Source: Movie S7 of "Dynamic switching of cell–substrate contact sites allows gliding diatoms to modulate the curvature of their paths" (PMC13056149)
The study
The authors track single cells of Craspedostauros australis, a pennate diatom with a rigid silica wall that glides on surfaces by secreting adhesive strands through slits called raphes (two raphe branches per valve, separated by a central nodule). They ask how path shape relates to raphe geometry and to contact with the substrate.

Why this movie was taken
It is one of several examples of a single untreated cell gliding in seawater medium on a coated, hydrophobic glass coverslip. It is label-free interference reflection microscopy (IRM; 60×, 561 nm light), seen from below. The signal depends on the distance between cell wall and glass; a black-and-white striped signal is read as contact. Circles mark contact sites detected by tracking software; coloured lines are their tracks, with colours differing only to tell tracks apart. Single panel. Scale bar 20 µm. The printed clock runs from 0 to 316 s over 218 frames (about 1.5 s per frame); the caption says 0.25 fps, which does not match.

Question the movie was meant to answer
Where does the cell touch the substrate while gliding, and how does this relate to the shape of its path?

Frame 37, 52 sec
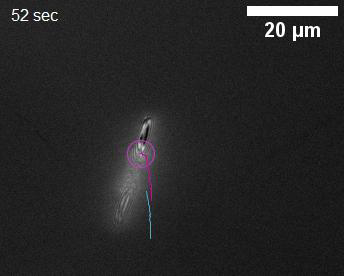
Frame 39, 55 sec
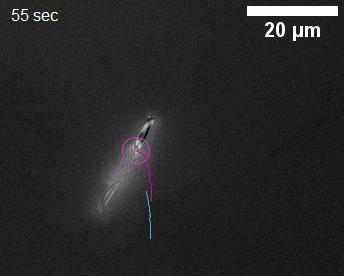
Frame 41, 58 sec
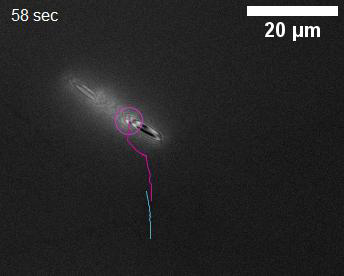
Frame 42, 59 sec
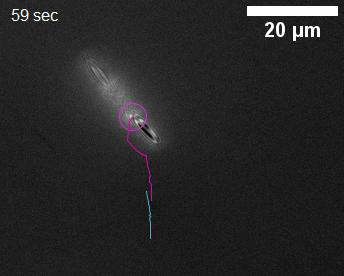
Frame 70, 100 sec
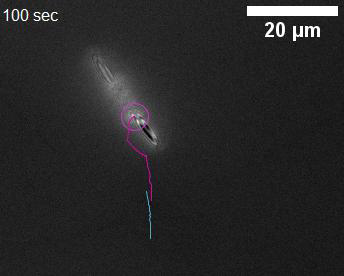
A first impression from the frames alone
The turning cell slows or stops at recurring headings. Frames and earlier measurements: all three passes slow near 145° from the starting direction. The cell holds there at about 59-108 s, a whip ends there at 157 s (about 505° cumulative), and the cell nearly stops there at 207-226 s (about 865°). It then reseats and glides away along almost the same heading. It is also slow near 350-30° on two of three passes (17-52 s and 183-200 s), and near 275-295° on both passes (118-129 s and about 176-177 s). The match is imperfect: a whip crosses 0° at 132-135 s, and a creep near 70-85° (140-153 s) has no counterpart. Inference: a constant internal torque plus a weak, direction-dependent influence would give one-way but uneven rotation. That influence could be slow flow, uneven coating, or the cell's own earlier deposits. The notes reject steady current as the driver, but not as a modulator. With so few passes, chance is possible.

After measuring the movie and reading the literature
Diatom turns in bursts; preferred headings not shown
One gliding diatom held by one end spins in one direction by long creeps and sudden whips, but the headings where it pauses do not match from turn to turn more often than chance would give.

After losing contact at its rear half, this one small diatom stays attached by one end and turns the same way for about 2.4 revolutions before lying flat again. The first reader suggested that its pauses recur at the same compass headings, as if flow, uneven coating or its own deposits held it back. Deciding the cause would need tracer beads, a rotated chamber and many spinning cells; none is available here.

I measured heading in frames 13-163. The pauses are real. For 68% of the time the cell creeps below 2° per second, yet nearly all its turning happens in brief bursts, seven of them whips of 62-129°, plain in the frames.

Recurrence does not hold up. In its favour, four of six long pauses form two matching pairs, near 3 and 12° and near 142 and 138°, and the part-revolution at the end resembles the first (r = 0.84). But on the second pass the cell whips through both headings and rests instead near 76°, where the other passes whip. Revolutions one and two are opposed: r = -0.52, the worst of 72 alignments. Simulated spins with strongly fixed pause headings gave 0.38 to 0.87, and never as low as -0.50; random-step spins reached it in only 3.6%, so neither model is a close fit. Shuffling the cell's own steps gives as many matching headings in 84% of orders. The match looks like arithmetic: five steps happen to total about two turns.

Relative spacing is regular only at first: three of six steps are 139-148°, while the first three whips share a pivot near the attached tip. Later the pivot moves about 3 µm and the steps are 101, 196 and 125°. Three steps in one cell are not a law.

The likeliest account, untested here, is stick-slip: one raphe branch drives while adhesive strands hold and give way. The cell speeds up before four of five whips examined, not the fifth. Jerky movement through elastic strands is discussed in the source and related work, and pivoting about an end is already a named behaviour. The source plots what appears to be this path, but against distance, which hides the pauses.

Other movies do not support a wider claim. The one clear multi-turn spin, in S2, is fairly even, with no long holds at 7 s sampling. S8 gives only partial turns; S1 lacks resolution. A weak directional influence cannot be excluded. Verdict: uneven rotation confirmed in one cell; preferred headings not supported.

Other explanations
1. Lab-frame direction modulates speed (slow flow, uneven coating, optics): about 10%. For: 4 of 6 long pauses pair up two turns apart; revolution 3 resembles revolution 1 (0.84). Against: revolution 2 is fast where 1 is slow (rank 72 of 72) and slow near 76°, where 1 and 3 whip. A weak effect masked by stick-slip is not excluded.
2. Own deposits or a sticky spot hold the cell at a place: about 10% as contributor. For: whips 1-3 share a pivot within about 1.5 µm, and spacing changes after it shifts. Against: one pivot, different pause headings, so it explains where the cell pivots, not which way it points.
3. Regular internal step of about 145°: about 10%. For: 3 of 6 steps at 139-148°, autocorrelation 0.59 at 290°. Against: the other 3 are 101, 196 and 125°.
4. Measurement artefact for the pauses: under 3%. Whips are visible directly; no duplicated frames.
5. Kick from the passing neighbour: unlikely; it is gone by 26 s in the supplied sheet, before the first whip at 54-59 s.

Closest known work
Nearest: PMC11962607 (opened by passages): five diatom species; defines Pivot (a partly adhered cell rotating about an end) and Stop states with dwell times. Same kind of behaviour; passages read do not test heading or step size within a spin.
PMC13056149 (source, opened by passages): apparently the same cell; one-contact tight turning, jerky strands; no angular time course found.
PMC11420354 (opened by passages): C. australis; summarises Gutierrez-Medina et al. 2022, where beads on the raphe alternate smooth motion with jerky <100 ms elastic snapping of EPS. Same idea, but linear and far shorter. The 2022 paper itself was not opened; the search did not find it.
PMC10547550 (opened by passages): apparent EPS tether stretched 3-4 µm, snapping at about 800 pN; no self-rotation.
Left as new: only the angular time course of this one cell (stop-go steps about a near-tip pivot), a detail of a known behaviour.

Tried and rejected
Phase-randomised surrogates (P = 0.87) preserve the autocorrelation, so cannot test periodicity; replaced by segment shuffles, step permutations and simulated spins. Lifted-half fringe contrast falls during the first four long holds but not consistently later, so no height trigger is claimed. Pooling S1 spinners failed: angles snap to 45°/135°. S8 angles scatter by several to over 10° when the lifted half is out of focus.

